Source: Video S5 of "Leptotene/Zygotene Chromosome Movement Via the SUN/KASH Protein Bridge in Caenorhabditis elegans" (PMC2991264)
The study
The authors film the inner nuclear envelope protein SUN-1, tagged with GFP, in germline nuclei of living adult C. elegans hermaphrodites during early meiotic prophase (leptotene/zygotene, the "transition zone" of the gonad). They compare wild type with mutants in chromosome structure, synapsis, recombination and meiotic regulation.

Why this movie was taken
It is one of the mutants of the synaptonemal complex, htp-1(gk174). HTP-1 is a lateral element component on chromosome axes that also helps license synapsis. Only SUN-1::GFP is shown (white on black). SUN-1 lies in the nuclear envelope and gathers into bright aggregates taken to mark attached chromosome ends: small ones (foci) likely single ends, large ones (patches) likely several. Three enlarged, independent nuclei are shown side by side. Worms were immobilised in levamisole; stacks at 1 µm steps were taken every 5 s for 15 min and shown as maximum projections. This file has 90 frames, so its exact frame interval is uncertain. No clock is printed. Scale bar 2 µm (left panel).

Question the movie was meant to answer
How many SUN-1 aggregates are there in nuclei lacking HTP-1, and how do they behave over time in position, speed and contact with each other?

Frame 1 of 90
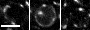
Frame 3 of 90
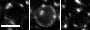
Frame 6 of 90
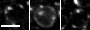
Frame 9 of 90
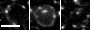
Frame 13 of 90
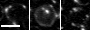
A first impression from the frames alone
A dim SUN-1 focus stays almost fixed while the main aggregate visits it and leaves. A dim focus sits near the same place in frames 1-9, before the main aggregate arrives. It is masked while the main aggregate dwells beside it (about frames 13-36). It is visible again from about frame 40, and from about frame 54 to 90 it hardly moves while other aggregates on the envelope make large moves. Note 9 read this focus as shed by the main aggregate. The early frames suggest instead that it may be a resident site that was visited. If so, the envelope may hold a chromosome end that SUN-1 marks but dynein does not move, or a SUN-1 cluster with no moving end. Mixed engaged and unengaged sites would lower mean speed in the mutant. Continuity through the masked period is inferred, and a neighbouring nucleus could supply the signal.

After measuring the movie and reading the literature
A dim, slow chromosome-end spot beside a bright one
In one worm germ-cell nucleus lacking HTP-1, a faint spot on the nuclear edge is there before and after a brighter spot parks beside it and is nearly still in the last 37 frames, but it appears to move earlier, so it is more likely a slow or pausing chromosome end than a fixed site.

Needed tests that cannot be run come first: without z-stacks or labels for pairing-centre proteins, ZYG-12 or dynein, neither depth nor motor attachment can be decided. The case is one focus in one of three nuclei of one movie.

When worm chromosomes seek partners, their ends are tied to SUN-1 clusters in the nuclear envelope and dragged by dynein. The first reader saw a faint cluster that seemed to stay put while a bright one came and left, and proposed a resident, perhaps motor-less, site.

The faint focus is real: 14 of 14 frames in 1-14 and 54 of 54 in 37-90. It exists from frame 1, well away from the main aggregate, so that aggregate did not shed it in this film. A shoulder in frames 19-26 and 35-36 favours persistence; frames 15-18 and 27-34 are unresolved, and fits there fail or land elsewhere.

Fixity holds only late. In frames 67-90 its Rg is 60 nm against 119 and 177 nm for two other aggregates; but in 54-66 a brighter one is nearly as quiet (60 against 46 nm), and so is a bright focus in the middle nucleus over its best 30 frames. In 37-53 the focus makes a 390 nm step and drifts half a micrometre back. Other upper foci share little of this, though a tracking switch at frame 40 is possible.

Against my reading: it is the only one of 15 long htp-1 tracks with a median 30-frame Rg below 100 nm, and it overlaps foci with a broken SUN/KASH bridge (16 of 34 such tracks). him-3 (0 of 21) and syp-2 distal (0 of 12) had none; wild type and htp-1;syp-1, with 3 tracks each, cannot show absence. Scale and frame interval are uncertain.

By the authors' extent measure the film arc is about 34-49 degrees with the radius read here, inside their 20-62 for htp-1, but about 18 if a 2 µm radius is assumed; their figure axis is labelled down to 3. They already report restrained motion, few exchanges and long coalescence in htp-1, and wider motion after SYP-1 depletion. Local 'pushed and pulled' motion is described in syp-2 backgrounds.

I commit to a slow, pausing focus, about 70%. Seen: its position and stillness. Untested: what it is attached to, and why it rests. Only its individual history is new.

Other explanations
1. Resident site without a motor link, or SUN-1 cluster with no chromosome end (about 10%). For: late Rg overlaps bridge-dead foci; dim. Against: apparent movement in 37-53. Deciding labels absent; not excluded.
2. Late focus is a fragment left by the main aggregate at frame 37, unrelated to the early one (about 8%). For: unresolved in 15-18 and 27-34. Against: shoulder in 19-26 and 35-36. As origin of the early focus, shedding is excluded in this film (present from frame 1).
3. Neighbouring nucleus or another depth (about 7%). For: maximum projection, 1 µm steps. Against: it lies on this nucleus's faint rim. Needs stacks.
4. Motion in depth hidden by projection (a contributor, or about 5% alone): untestable here.
5. Noise, repeated frames or whole-nucleus drift: noise and repeats rejected; shared upper-nucleus motion accounts for only 109 to 99 nm of the y spread. Panel-wide registration was not obtained.

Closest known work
Nearest: PMC2991264 (source, opened): same mutant, marker and movie set; restrained aggregates, arcs and long coalescence reported. Left as new: only the history of this single dim focus (present before, beside and after one visit); no new class or mechanism.
PMC3591285 (opened): in syp-2 backgrounds some SUN-1 aggregates are 'pushed and pulled on the spot', velocity not reduced; same local motion, other genotype and stage.
PMC3649994 (opened): reduced SUN-1 mobility in spd-3, largely immobile under azide; population effect.
PMC8656277 (opened): yeast telomeres pause ('jiggle in place') between transported runs; other organism, pauses of 5-15 s.
PMC9908027 (opened): X pairing-centre speed greatly reduced without MJL-1; ends uncoupled from LINC in a different mutant.
All read as keyword passages.

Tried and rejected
Automatic visit counting: rejected because it flags him-3 and G311V, where the paper counts none. First tracking runs failed and were rerun. Panel registration failed on a software option; replaced by subtracting other foci. First synthetic spot test let one position lock onto noise (1214 nm); redone with constrained matching. Ring fit failed on G311V, so no angular comparison with it is claimed; resampling spectra undecided. Rejected readings: immobile throughout; shed by the main aggregate as origin.

